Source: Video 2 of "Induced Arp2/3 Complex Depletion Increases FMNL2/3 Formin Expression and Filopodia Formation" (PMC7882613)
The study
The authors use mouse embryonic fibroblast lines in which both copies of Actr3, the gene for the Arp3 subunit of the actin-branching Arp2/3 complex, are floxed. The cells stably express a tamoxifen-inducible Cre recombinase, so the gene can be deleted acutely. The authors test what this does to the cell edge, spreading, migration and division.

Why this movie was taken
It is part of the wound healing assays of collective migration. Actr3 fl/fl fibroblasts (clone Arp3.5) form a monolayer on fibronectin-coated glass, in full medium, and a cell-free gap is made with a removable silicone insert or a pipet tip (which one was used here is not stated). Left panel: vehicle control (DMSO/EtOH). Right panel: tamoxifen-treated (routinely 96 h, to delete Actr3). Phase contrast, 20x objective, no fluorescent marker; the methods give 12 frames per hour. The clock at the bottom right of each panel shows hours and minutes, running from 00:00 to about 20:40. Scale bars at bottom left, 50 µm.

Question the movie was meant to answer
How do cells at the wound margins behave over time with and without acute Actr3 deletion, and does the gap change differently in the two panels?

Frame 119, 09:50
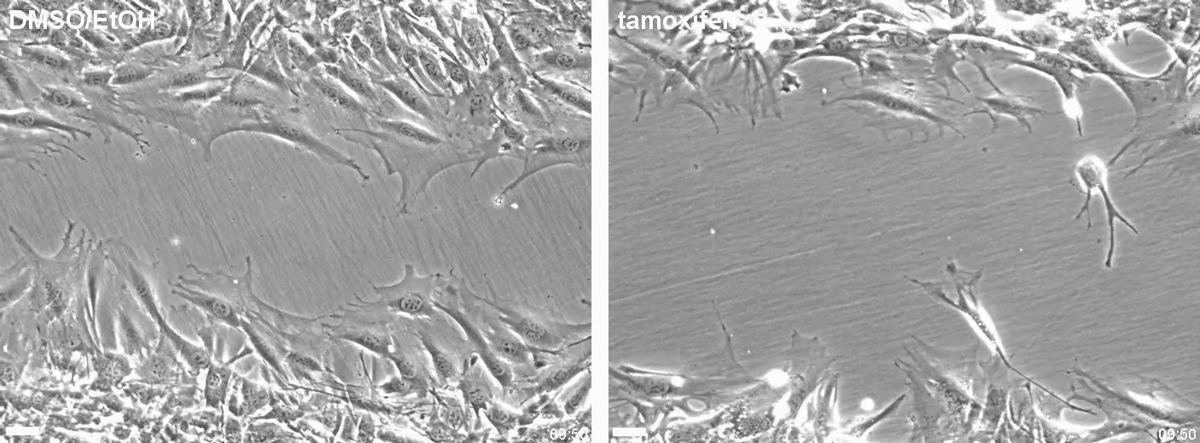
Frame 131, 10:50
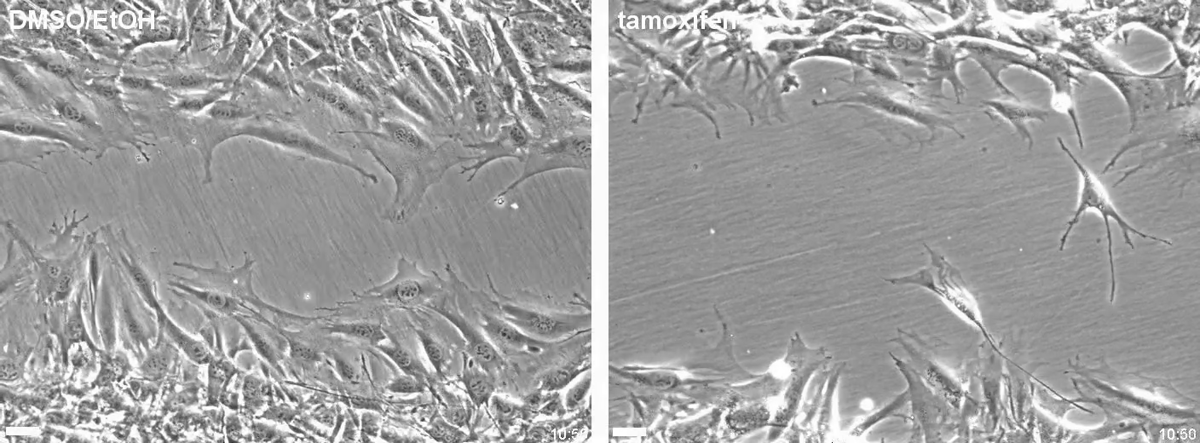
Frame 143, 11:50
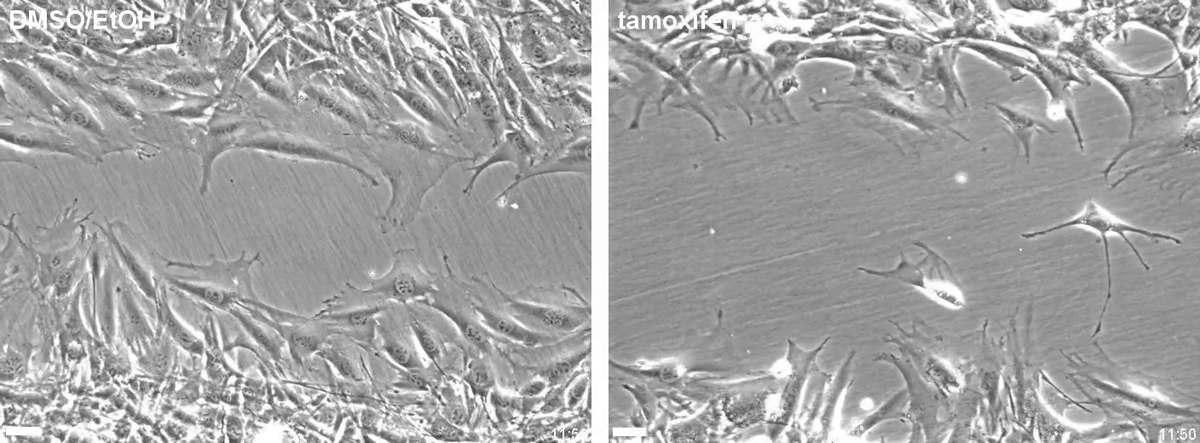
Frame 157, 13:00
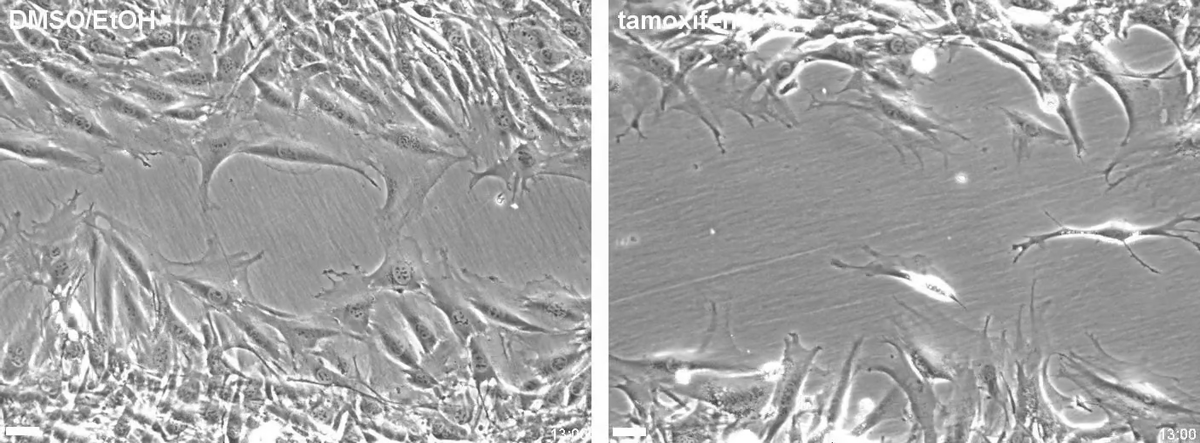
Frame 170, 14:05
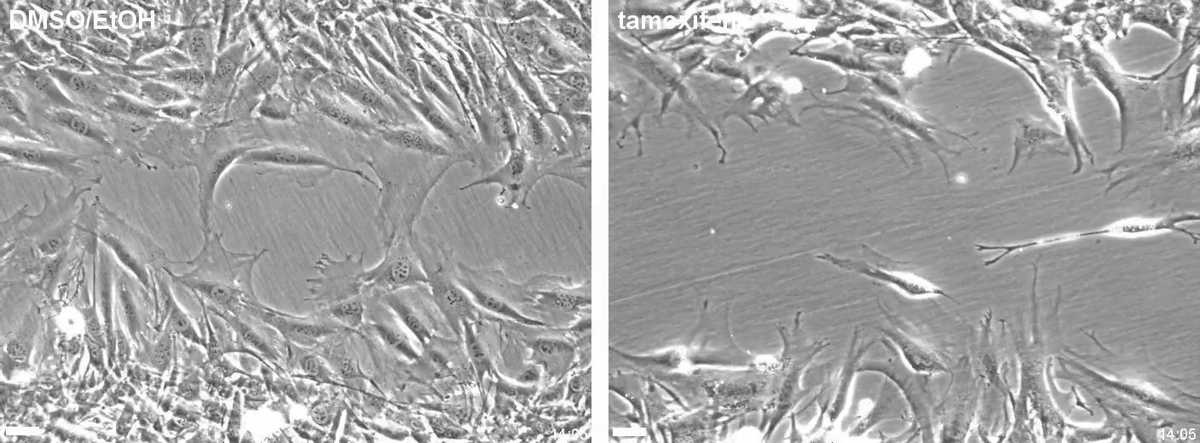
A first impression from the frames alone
The stub left by the departing cell appears to become the downward-reaching process, and the separated partners meet again. The notes treat the stub (09:40-09:50) and the downward-reaching cell as separate. In the close-ups, a thin process occupies the stub's position in every sampled frame from 09:50 to 13:05 and gradually lengthens and thickens. The departed cell's rear-directed process points toward this tip. By eye, their tips are only about 20 µm apart at 11:20, and by 11:50 the rear process has almost gone. Around 17:00 processes of the two cells join. Inference: the tether may have been partly a neighbour's process, drawn out by the leaving cell and then growing by itself. Alternatively, a severed tail may have remained attached to the margin, or a new process may have grown along retraction fibres or a deposited track. Mechanically seeded follower protrusion would link solitary escape to later margin advance without a shared lamellipodium.

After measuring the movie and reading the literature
Processes left behind departing cells keep growing
In both of the two cases seen where a fibroblast lacking Arp3 pulled free of the wound edge, a thin process left behind at its rear stayed and later lay at the front of an advancing edge cell, but nothing shows that the departure caused this.

The decisive tests are missing: nothing labels membranes, so ownership of the process is unknown, and growth at break sites was not compared statistically with growth elsewhere. What follows is two events in one movie.

At the upper margin the continuity the first reader saw is real. The field does not drift. One dark process can be followed from frame 113 into the later forked, downward-reaching front. After frame 121 its tip advances about 121 µm in 6 h, with pauses, and it widens from about 1.5 to 6-8 µm.

Three details change. The strand that visibly tied the leaving cell to the margin snapped at frames 109-110, about 30 µm above the exposed stub and 15-20 min before it shows. Early lengthening is mostly unmasking: the stub's upper end appears in step with the rising sphere, its lower end as the rear moves off. And the later reunion, frames 202-203, is on a side branch.

Whose process is it? A margin cell's tip pointed along its line during departure, and from about frames 150-156 the two are one dark body. Before that the join is not shown, and the dark stub ends at a fixed row even after the sphere's edge has dropped, which counts against a simple reading. Its tip also moves with the departing rear for three frames before standing still, so a short pull is possible.

The lower margin offers the only other departure. I first read it as a counterexample; closer frames overturn that. The tether snapped at frames 136-137 and its margin piece recoiled. But a separate short process stood at the break in the next frame, persisted, forked at frames 165-168 and lay at the front of a margin cell that advanced. A flat cell front was already under the tether. The process itself is not resolved before the break, so release or pulling is not excluded.

So in 2 of 2 departures a process at the departing cell's rear persists and later belongs to an advancing front, and in 2 of 2 the visible tether itself withdrew. Against a causal link, neighbouring processes near the second site were visible before the break and, by eye, grew at least as far. Processes are common on these margins anyway.

The paper plots only closure velocity for this assay and does not describe these events in what I read. Event 1's tip speed, 0.33 µm/min, is of the same order as its monolayer velocity (0.28), a different quantity. The best reading is exposed follower fronts that keep growing; drawn-out processes remain a serious rival. Mosaic membrane labels would decide.

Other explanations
1. Neighbour's process stuck to, drawn out or freed by the leaving cell, which seeds later growth (the reader's idea): about 25%. For: tip follows the rear for 3 frames; in event 2 the process appears between two frames exactly at the break; 2 of 2 departures leave one. Against: tip stands still f116-121 while the rear moves on about 20 px; both visible tethers were other strands and withdrew; nearby non-break processes grew at least as far (by eye).
2. New growth along a retraction fibre or deposited track: about 8%. For: grows first along the path of the cell. Against: no fibre resolved ahead of the tip at f121-135, though one could be missed.
3. Remnant torn from the departed cell that stays attached and later fuses or is overtaken: about 7%. For: dark segment with no proven join until about f150. Against: hours of growth and forking.
4. Process of the bright sphere, which settled between f16 and f22 and loses brightness at f156-166: about 7%. For: stub meets its lower edge. Against: the stub stays put when the sphere shifts left; event 2 has no sphere.
5. Drift or repeated frames: excluded. Remaining about 3%: unknown.

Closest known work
Nearest opened: PMC7882613 (source), same cells: filopodial protrusion without Arp2/3, filopodia as tracks for cytoplasm, slow closure. Left as new: only the description that a process at a departing cell's rear persisted in 2 of 2 departures.
PMC7407199 (opened, passages): Nckap1-null MEFs without lamellipodia can move with a single thin pseudopod. Differs: no departure or tether break in the passages read.
PMC7862658 (opened, passages): Drosophila myotubes migrate by formin-dependent filopodia; laser ablation leads to new matrix adhesions along the free edge. Same: a freed edge becomes active without lamellipodia. Differs: tissue, method, no tracked stub.
PMC4509518 (opened, review): tension, recoil and separation in contact inhibition of locomotion. Differs: protrusion there is away from the contact.
PMC3102083 (listing only): intercellular bridges in zebrafish.
Searches on leader-follower tethers and inherited fibres showed no paper with a stub becoming a follower's process.

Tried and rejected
My first draft said the second break left no process. Close frames show that was wrong and it is withdrawn. Component tracker lost the stub at f115; ridge trace gave one wrong tip at f115 and unreliable upper ends after about f149. Automatic tip finding for event 2 jumped between cells and is not used; those positions are by eye. Joint path test at f116-144 invalid. Kymographs of other margin regions too crowded for a rate. Control panel: no lone escape in eight frames viewed, so it cannot test the idea.

